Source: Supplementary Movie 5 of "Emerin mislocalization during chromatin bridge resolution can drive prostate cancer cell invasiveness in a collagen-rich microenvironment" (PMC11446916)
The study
The authors examine micronuclei in human prostate cancer cells and patient samples, and the distribution of emerin, a membrane protein of the nuclear envelope and endoplasmic reticulum. Some micronuclei stain more brightly for emerin than the nuclear envelope does; the authors call these emerin-rich micronuclei.

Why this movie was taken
It is an inverse FRAP (iFRAP) experiment. A live PC-3 cell stably expressing EGFP-emerin is imaged by spinning-disk confocal microscopy (60x oil objective, 37 °C), and its emerin-rich micronucleus is targeted with a 405 nm laser at maximum power. The only fluorescent marker is EGFP-emerin. There is a single panel, shown in false colour, apparently from dark blue (low) to red (high); no colour key is given. The printed clock is in seconds and runs from 0 to 540, about 5 s per frame. Scale bar 10 µm. The frame at which bleaching begins, and whether it is repeated, are not stated.

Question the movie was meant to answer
When the micronucleus is targeted by the bleaching laser, what happens over time to the EGFP-emerin signal there and at the nuclear envelope?

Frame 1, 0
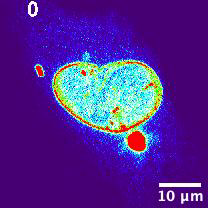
This PC-3 cell keeps emerin in one continuous membrane system, the ER and the nuclear envelope, and the experiment asks whether a micronucleus shares that pool. Emerin is a tail-anchored protein. In other work it inserts into the ER, diffuses through the membrane to the inner nuclear membrane, and is retained there by binding lamin A/C and the chromatin protein BAF. If the micronucleus exchanges emerin through connected ER, bleaching it could draw in fluorescent molecules and dim the main envelope, especially if bleaching is repeated. If its emerin is tightly bound or cut off, the loss should stay local.

At this point EGFP-emerin outlines the lobed main nucleus as a thin rim, while the ER in the surrounding cytoplasm is faint. The weaker signal across the nucleus probably comes from envelope above and below the focal plane, and the bright spots and short streaks within it may be envelope folds. A body about 4–5 µm wide, close against the nucleus, is filled with strong signal and is probably the targeted micronucleus; a smaller, elongated body on the other side may be a second one. Neither shows any loss, so this looks like the pre-bleach state. Both are at the top of the display range, which could hide an early, modest decline.

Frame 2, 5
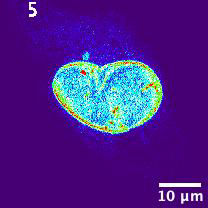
The laser has destroyed EGFP fluorescence in the micronucleus: the brightest structure in the cell is at background within one 5 s interval. Emerin itself is presumably still there, unseen. The smaller body on the other side vanishes too, although envelope lying between the two stays fluorescent. Membrane exchange could hardly empty it so fast at that distance, so both bodies were probably targeted.

The main envelope also dims, by roughly a quarter where it faces the micronucleus and a fifth where it faces the smaller body, with little change on the side away from both. The ER loses most of its signal out to about 10 µm from the micronucleus, while ER across the nucleus loses about a quarter. In other cells, emerin diffuses at roughly 0.3 µm²/s in the ER and more slowly in the envelope, covering only a few micrometres in 5 s. Spill-over of bleaching light therefore probably explains much of this first drop, with mobile ER emerin crossing the beam contributing nearby. The intranuclear spots persist. Recovery in the micronucleus, or continued envelope dimming, would be better evidence of exchange.

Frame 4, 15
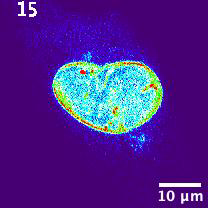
Fluorescent emerin is probably beginning to re-enter the bleached micronucleus. A faint, patchy signal about the micronucleus's original width appears beside the nucleus by clock 10 and is clearer at 15, in a place that was almost empty at 5. Thinly labelled ER around it also brightens slightly. New EGFP-emerin could hardly be made and mature this quickly, so the likely source is unbleached emerin diffusing in through connected ER. At the published ER mobility, molecules would spread about 3–4 µm in 10 s. The ER has been largely emptied for about 10 µm around, so the nearest membrane still well filled is the main envelope, only a few micrometres away; the outer envelope and the ER joined to it could supply these first molecules. Some EGFP returning from a reversible dark state could also contribute.

The signal is still far below its starting level and forms no clear rim, so it may partly be ER around the micronucleus. The main envelope and its bright internal spots show no consistent further loss. That fits the earlier view that much of the first drop was direct bleaching, while slow exchange with the envelope remains possible.

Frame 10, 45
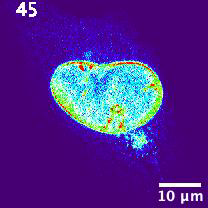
Fluorescent emerin keeps entering the micronucleus and is now collecting there. Its signal rises fairly steadily from a few faint patches to a filled body clearly brighter than the surrounding ER, though still well below its starting level. A dark-state rebound would probably have finished within seconds, so delivery of unbleached emerin through connected ER is now the better explanation. Net gain also argues against effective repeated bleaching in this interval.

Because the body outshines nearby ER, the arriving emerin is probably held by binding partners or by dense membrane. Emerin crossing the emptied ER, some 8–10 µm wide, would need about a minute at the published mobility, so plain diffusion could account for much of this rise and slow exchange need not be invoked yet. The smaller body has not reappeared, so it is probably less well supplied.

The main envelope shows no uniform loss: its side facing the micronucleus weakens while the notched side strengthens, the notch flattens and the internal folds change shape. Loss nearest the micronucleus is what donation would produce, but a nuclear tilt or focal shift would explain the opposite gain as well, so donation is still unproven.

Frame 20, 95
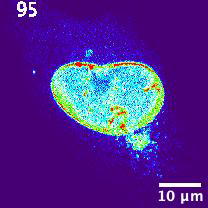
The micronucleus keeps gaining fluorescent emerin, but more slowly than before: it fills out and brightens modestly, still well below its starting level. The surrounding ER becomes more strongly speckled and its signal reaches farther from the nucleus, so ER emptied by the bleach is probably refilling from the rest of the network alongside the micronucleus. The micronucleus stays brighter than this ER, in keeping with retention. Its slow gain suggests that arriving molecules must replace bleached emerin as it unbinds, or that supply is limited.

The smaller body on the other side now shows a compact, weak signal, perhaps the start of its own recovery, although nearby ER could also explain it.

The main envelope shows no clear overall dimming. Its emerin pool is much larger, so a small donation could go unnoticed, particularly where the rim is at the top of the display range. Continued net gain again argues against effective repeated bleaching here.

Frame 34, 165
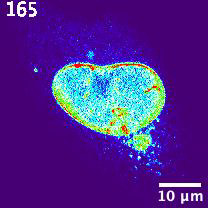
The micronucleus is still accumulating fluorescent emerin, but only slowly. Over 70 s its signal rises modestly and becomes more even across a compact body, with a few brighter spots that vary from moment to moment, and it stays below its pre-bleach level. The micronucleus now outshines the envelope signal across the middle of the main nucleus and approaches the weaker stretches of the rim. Emerin binding or stacked membrane could explain this, although a small body also keeps more of its membrane in focus.

The ER beside it has almost stopped brightening and now holds distinct puncta that persist from frame to frame, so simple equilibration with ER is unlikely to explain the micronucleus's signal. The slow phase probably reflects turnover of bound, bleached emerin, with limited supply still possible.

The smaller body, too, is recovering: its total signal nearly doubles as a compact spot, so it receives emerin from outside, though later and less than the micronucleus. The main envelope's rim keeps its intensity and its folds shift slightly. ER on the far side of the nucleus dims by about a tenth, a possible first sign that this mobile pool is being drawn on, although thinning or a focal shift could look the same.

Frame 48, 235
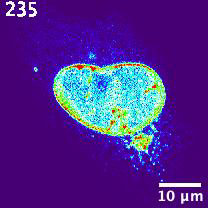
The micronucleus is regaining its emerin-rich state: it is still collecting fluorescent emerin nearly four minutes after the bleach, with no clear plateau. From about clock 200, patches within it reach the top of the display range. They recur near its nucleus-facing and outer edges, so they are probably more than the earlier flicker and may mark local binding sites or folded membrane. The body as a whole remains below its pre-bleach level.

The adjacent ER stays dim and speckled, consistent with its acting as a conduit while the micronucleus retains what arrives. A gain lasting minutes fits gradual replacement of bound, bleached emerin, though a narrow membrane connection could also slow it. The smaller body gains about another quarter, so both bleached bodies are exchanging with unbleached emerin at the same time.

The main envelope's folds lose some of their brightest signal, and the upper rim may weaken slightly while the stretch facing the micronucleus gains. This mixture fits a small tilt or focal shift better than uniform depletion. ER across the nucleus is slightly dimmer again.

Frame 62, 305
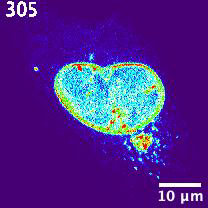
The micronucleus is still accumulating emerin and now looks emerin-rich relative to the envelope beside it: by clock 270 more of it reaches the top of the display range, and this holds through 305, while the adjacent rim stays mostly below that level. The whole body has not returned to its uniform pre-bleach brightness. Five minutes of gain probably means that fluorescent emerin keeps replacing bleached molecules at binding sites as they unbind, although slow supply would look similar.

The signal around the micronucleus persists as separate puncta that move little between frames. Calling it all continuous ER may have been too simple: some may be vesicles or ER fragments, perhaps from local laser damage, and a connected route is inferred rather than seen.

The smaller body continues to recover: its total signal rises by about another quarter, and by 270–305 its centre is about as bright as the weaker envelope rim, although it is only about 1.2 µm across, smaller than before the bleach. The rim of the left lobe weakens a little, as donation would predict, but the notch also begins to re-form, so nuclear movement could explain it; the rest of the rim holds.

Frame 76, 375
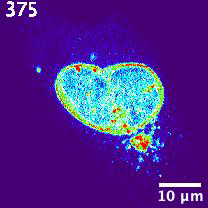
The micronucleus is still gaining fluorescent emerin more than six minutes after the bleach. Its strongest patches, toward the nucleus and at the outer edge, keep their places and spread until they nearly join by clock 375, with weaker gaps between. Growth around fixed sites fits stable retention better than free mixing in a membrane. At ruptures of the main nucleus in other cells, BAF on the exposed DNA recruits emerin-family (LEM-domain) proteins and membrane [PMC8909658]. Something similar could explain why this micronucleus is filled rather than rimmed. An unruptured micronucleus could also be emerin-rich from the start, because chromatin near dense spindle microtubules is first wrapped in envelope rich in BAF, emerin and lamin A/C [PMC8080619]. Nothing here marks rupture, BAF or DNA.

The surrounding puncta shift and regroup but are not seen fusing with the micronucleus, so vesicle delivery has no direct support and connected ER remains the likelier, unseen route.

The smaller body keeps roughly the signal it had reached, still far below its pre-bleach total, so its recovery has stalled. The main envelope changes little: the upper-left rim loses some of its strongest signal while the upper-right rim holds, too uneven to separate donation from nuclear movement or imaging bleach.

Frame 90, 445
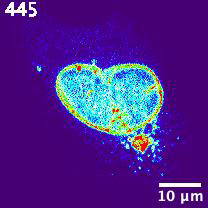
The micronucleus continues to concentrate fluorescent emerin, and its retaining sites now merge. The patches at its nucleus-facing and outer edges join by about clock 410 and form a broad, persistent arc by 445, while a weaker region remains beside it. This uneven filling suggests that emerin-binding chromatin or folded membrane is concentrated on one side, or that bleached emerin is replaced faster there. Because the arc is at the top of the display range, further gain inside it would be hidden, so an apparent slowing would not prove a plateau.

The nearby puncta keep rearranging, without visibly merging into the micronucleus or brightening to match it. The bleached smaller body keeps its partial recovery without further gain.

The main envelope's upper-right rim, which had held, loses its strongest signal while the right flank gains some. Such redistribution fits nuclear tilt or a focal shift better than uniform depletion, so donation remains unproven. A separate faint patch above the left lobe, which the laser never bleached and which is probably ER or a small membrane cluster, comes about 1 µm closer to the envelope; this too points to nuclear or membrane movement.

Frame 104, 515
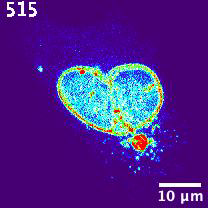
The micronucleus has nearly regained its emerin-rich state, about eight and a half minutes after the bleach. The weaker region beside the arc fills from about clock 480, and by 515 most of the body is at the top of the display range, with only a few gaps. This side therefore probably has binding sites or dense membrane too, and refilled more slowly, so the earlier idea that retaining material lay mainly on one side now looks weaker. Most of its bleached emerin has probably been exchanged, but with the display saturated, complete recovery cannot be claimed.

The nearby ER and puncta stay much dimmer, so the micronucleus still retains what arrives. ER on the far side of the nucleus is dimmer again, as expected if mobile ER emerin is being drawn into retaining sites, though a thinner or defocused cell edge could look alike.

The main envelope keeps a continuous rim: the notched upper side weakens further as the notch deepens, while the right flank and lower-left hold. That pattern fits tilt or a focal shift, so donation remains unproven. The unbleached patch above the left lobe is no longer distinct from the rim; it may have moved against the envelope or out of focus.

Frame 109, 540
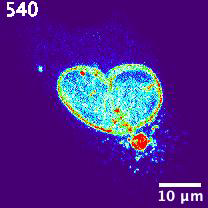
The micronucleus now holds its refilled, emerin-rich state. Over these 25 s most of the body stays at the top of the display range, and the few remaining gaps change no more than they flicker between moments. This could be exchange approaching balance, with fluorescent emerin binding about as fast as it leaves, but the saturated display would also hide further gain.

Across nine minutes, the micronucleus's emerin proves replaceable yet strongly retained: it refills slowly from outside and far outshines the nearby ER and puncta, which stay dim. New EGFP maturation could add only a little in this time, so most of the signal was probably delivered by existing molecules, likely through connected ER that is not resolved here.

The main envelope keeps its continuous rim and folds. After the abrupt early dimming, its average rim signal has changed only slightly and in patches, so a large drain into the micronucleus is unlikely. ER across the nucleus, by contrast, has lost about a third of its signal since about clock 95. Imaging bleach should have dimmed the envelope as well, so the mobile ER pool is the better candidate donor, although cell thinning or focus could contribute. A small contribution from the much bigger envelope pool remains possible.

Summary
Emerin is a membrane protein made in the ER. In other work it diffuses through connected membranes and is held at the inner nuclear membrane by lamins and BAF. In this PC-3 cell, EGFP-emerin filled a micronucleus beside the main nucleus far more strongly than it labelled the surrounding ER (clock 0). By 5 s, the laser had removed the signal from the micronucleus, from a smaller body across the nucleus, and from most of the ER within about 10 µm; the main envelope had dimmed, at least partly from stray bleaching light. Fluorescent emerin reappeared in the micronucleus from 10–15 s and formed a filled body by 45 s. The ER beside it stopped brightening by about 95–165 s, yet the micronucleus kept accumulating, with bright patches from about 200 s that spread, joined and nearly filled the body by 515–540 s. So the micronucleus retains emerin that remains replaceable from outside. Delivery through ER and slow replacement of bound, bleached molecules probably explain the minutes-long refill. The smaller body also regained signal, from about 55–60 s to a partial plateau after about 270 s. The main envelope changed only patchily after the first drop, while ER across the nucleus lost about a third of its signal from about 95 s onward.

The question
The movie answers partly. For the micronucleus the answer is clear: EGFP-emerin is lost within 5 s, then returns progressively (15, 45, 235, 375 s) to near its starting appearance by 515–540 s. Display saturation prevents measuring complete recovery. For the envelope the answer is weaker. Its signal drops abruptly at 5 s, then stays a continuous rim whose average hardly changes. By 540 s the upper rim is weaker than at 0, while the lower-left and right stretches remain strong. Sustained, uniform depletion is not seen, and a small donation cannot be separated from stray bleaching, imaging bleach or nuclear tilt. Emerin therefore enters from outside the micronucleus. The fading far-side ER makes the mobile ER pool the likelier donor, but the source is not proven. In the paper's companion movie, where part of a main envelope was bleached, that part was still mostly unfilled at 600 s. Envelope emerin may therefore exchange more slowly than micronuclear emerin, although the bleached area there was larger.

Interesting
1. The smaller body vanished with the micronucleus, reappeared about 50 s later than it, brightened until about 270 s and then stalled as a spot much smaller than before. It may be poorly connected to the emerin pool, or may have shrunk or partly left focus. I am confident of the time course but not of the cause; z-stacks with DNA and ER markers, bleaching it alone, would test this.

2. The smooth haze around the micronucleus before bleaching was replaced by speckles by 95 s and by persistent, distinct puncta from about 165 s, coarser after about 375 s. In the companion movie, bleached ER refilled as a diffuse haze without puncta, so bleaching alone need not produce them. The ER here may have been fragmented by the laser, or membrane may be forming vesicles. An ER-lumen marker, membrane marker and mock-bleached or lower-power controls would distinguish these.

3. Emerin refilled the micronucleus unevenly, from persistent patches that grew and merged. I am fairly confident of the pattern, but only moderately that it reflects local binding sites, since saturation distorts it. Imaging BAF, DNA and a rupture reporter, with unsaturated FRAP of BAF-binding emerin mutants, would test whether exposed chromatin holds the protein.

